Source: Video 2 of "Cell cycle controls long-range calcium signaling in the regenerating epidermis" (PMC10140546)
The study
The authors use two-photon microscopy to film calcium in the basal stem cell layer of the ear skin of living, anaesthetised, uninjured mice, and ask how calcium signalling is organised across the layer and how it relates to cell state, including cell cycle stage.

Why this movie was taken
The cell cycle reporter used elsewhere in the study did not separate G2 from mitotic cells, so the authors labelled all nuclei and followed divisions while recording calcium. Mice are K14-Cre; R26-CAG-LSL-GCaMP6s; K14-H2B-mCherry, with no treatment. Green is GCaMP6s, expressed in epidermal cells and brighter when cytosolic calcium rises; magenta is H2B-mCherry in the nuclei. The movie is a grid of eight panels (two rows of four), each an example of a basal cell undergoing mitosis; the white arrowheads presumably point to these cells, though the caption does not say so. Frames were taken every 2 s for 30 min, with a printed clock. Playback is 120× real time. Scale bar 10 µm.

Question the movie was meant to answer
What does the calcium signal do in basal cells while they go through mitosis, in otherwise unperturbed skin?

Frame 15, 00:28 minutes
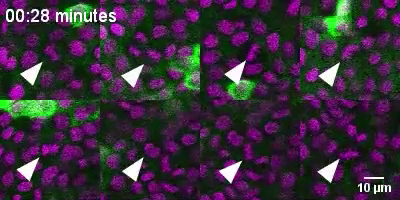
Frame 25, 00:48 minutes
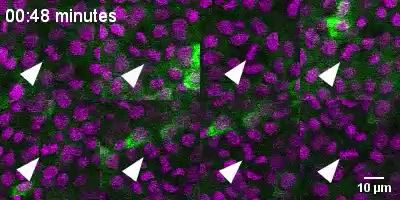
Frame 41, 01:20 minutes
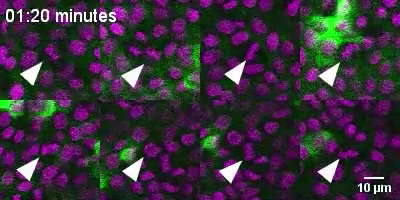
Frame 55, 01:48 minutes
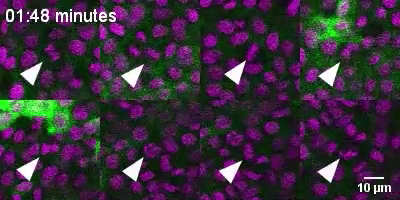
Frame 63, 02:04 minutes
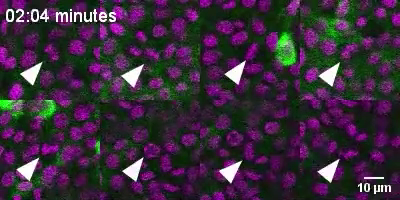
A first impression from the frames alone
An early calcium relay lights cells on both sides of a dark cell that later divides. Seen: at 01:44-01:48 the patch recruits one cell on each side of a dark zone. The irregular, narrow H2B-mCherry body in that zone stays dark. Followed forward at the same site, this body becomes a bar, then a ring, and splits into two masses by about 23:00. Note 4 took the silent cells touching this patch as evidence of selective recruitment among interphase cells, but at least one was probably already in prometaphase or metaphase about 20 min before its sisters separated. Inference: quiescence may begin before a clean plate forms, and the patch may flow around a mitotic gap. This is one cell, and its stage at 01:48 is read from chromatin shape alone.

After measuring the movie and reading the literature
A dividing cell ignores its neighbours' calcium flash
A skin stem cell in the middle of dividing stayed mostly or wholly dark while the cells above it, and then the cells on each side, lit up with calcium, which is one more unmarked example of what the source paper already says about dividing cells.

Three tests that the full claim needs could not be run: a membrane label, a positive control for the sensor in this cell, and filming from G2 into mitosis. A fourth limit is that everything counted comes from one recording.

In the basal layer of resting ear skin, a group of about twelve cells flashes at around 80 s. Some 20-30 s later the cell on the right edge of a dark gap lights, then the one on the left. Inside the gap sits a cell with a narrow chromatin bar. The first reader saw this correctly.

The panels of Video 2 are crops of Video 1, so the cell could be followed in the uncropped field. The bar is one object from frame 1: 17 x 9 pixels at the start, 15 x 8 at the flash, 17 x 8.5 at 18 min, a ring at 21 min and two masses from 22.7 min. The cell was mitotic during the flash. Green over its plate and left cytoplasm did not rise while its flanks rose by 73 and 96 units. Against this, a disc on its right side rose by 58 together with the right flank cell. That is probably the flank cell's protrusion, but it is unproven.

Two parts of the interpretation fail. The bar is already plate-sized at frame 1, so nothing shows silence beginning before the plate. And the patch spreads radially and borders both flanks, so no flow around the gap is needed. The useful correction stands: at least one dark cell beside the patch was not in interphase.

One dark cell means little: 29% of interphase cells with two neighbour-lit episodes were also silent, and 7 of 9 nuclei slightly farther from this patch stayed dark. Pooling is stronger but depends on threshold. At the middle setting, 9 of 9 testable mitotic cells were silent in 29 episodes, against 35% responses in interphase (matched chance 5e-4). At the strict setting only three cells and seven episodes are testable (0.03); at the loose one there is one response in 41. In the demecolcine movie green crescents hug dark cells, by eye only.

The source paper already states that mitotic cells lack calcium transients, and Fig. 2D, taken from this panel, shows calcium passing beside the arrowed neighbour. This cell is a ninth, unmarked example. Cause is untested. Store-operated calcium entry is reported shut in mitosis; low junctional Cx43 is a weak sole cause, since G2 cells have at least as little and do signal.

For readers: the eight examples come from one field, and files V3 and V4 are swapped relative to their captions. The finding is real, and ordinary.

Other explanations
1. Silence begins before a clean plate forms: not supported (about 10%). The bar is about the same size at 0.2, 1.8 and 18 min; 0 pre-plate cells were followed, so onset is untested rather than excluded.

2. Detour around the mitotic gap: about 10%. The patch spreads radially from a seed above and borders the flank cells, so no route round the dark cell is needed.

3. Ordinary non-response: about 10-30% for this one cell (29% of matched interphase cells); for the set, 0.03 to 1e-5 depending on threshold.

4. Part of the cell did respond (right cytoplasm): about 15%; the right disc has 2 events. The bright lobe there rises and falls with the flank cell, which favours the flank cell.

5. No working GCaMP6s: about 10%. Baseline 18.7-23.9 resembles neighbours, but haze could supply that.

6. Out of focus cytoplasm: about 5-10%; chromatin stays in focus.

7. Low junctional Cx43 as sole cause: weak. Fig. 3D shows Cx43 at least as low in G2, which signals, and Cx43 loss does not lower event number.

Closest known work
Nearest: PMC10140546 (source; passages read): same finding, same recording, adjacent mitotic cell. Left as new: one unmarked cell, and a comparison conditional on lit neighbours, from one recording.
PMC7758162 (passages read): store-operated Ca2+ entry is completely inhibited in mitosis and mitotic Ca2+ signals are local; no intercellular flash.
PMC6910830 (not opened; abstract): local centrosomal Ca2+ signal in mitotic mammalian cells, which this movie could not resolve.
PMC10938063 (opened): correction, unrelated.
Searches for waves bypassing mitotic cells and for mitotic gap-junction loss returned nothing closer.

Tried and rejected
Onset of silence before plate formation: bar about unchanged from frame 1. Detour around the gap: patch is radial. Strict neighbour threshold: 7 of 10 mitotic cells had no lit-neighbour episode, so their silence was uninformative; repeated at lower thresholds, one response appears in 41 at the loosest. The event detector finds known cases: 43 of 58 nuclei in the local crop, though that count includes the target's patch-contaminated 8-px disc. The mitotic-arrest movie was not under its labelled name; it was file V3, viewed but not measured.

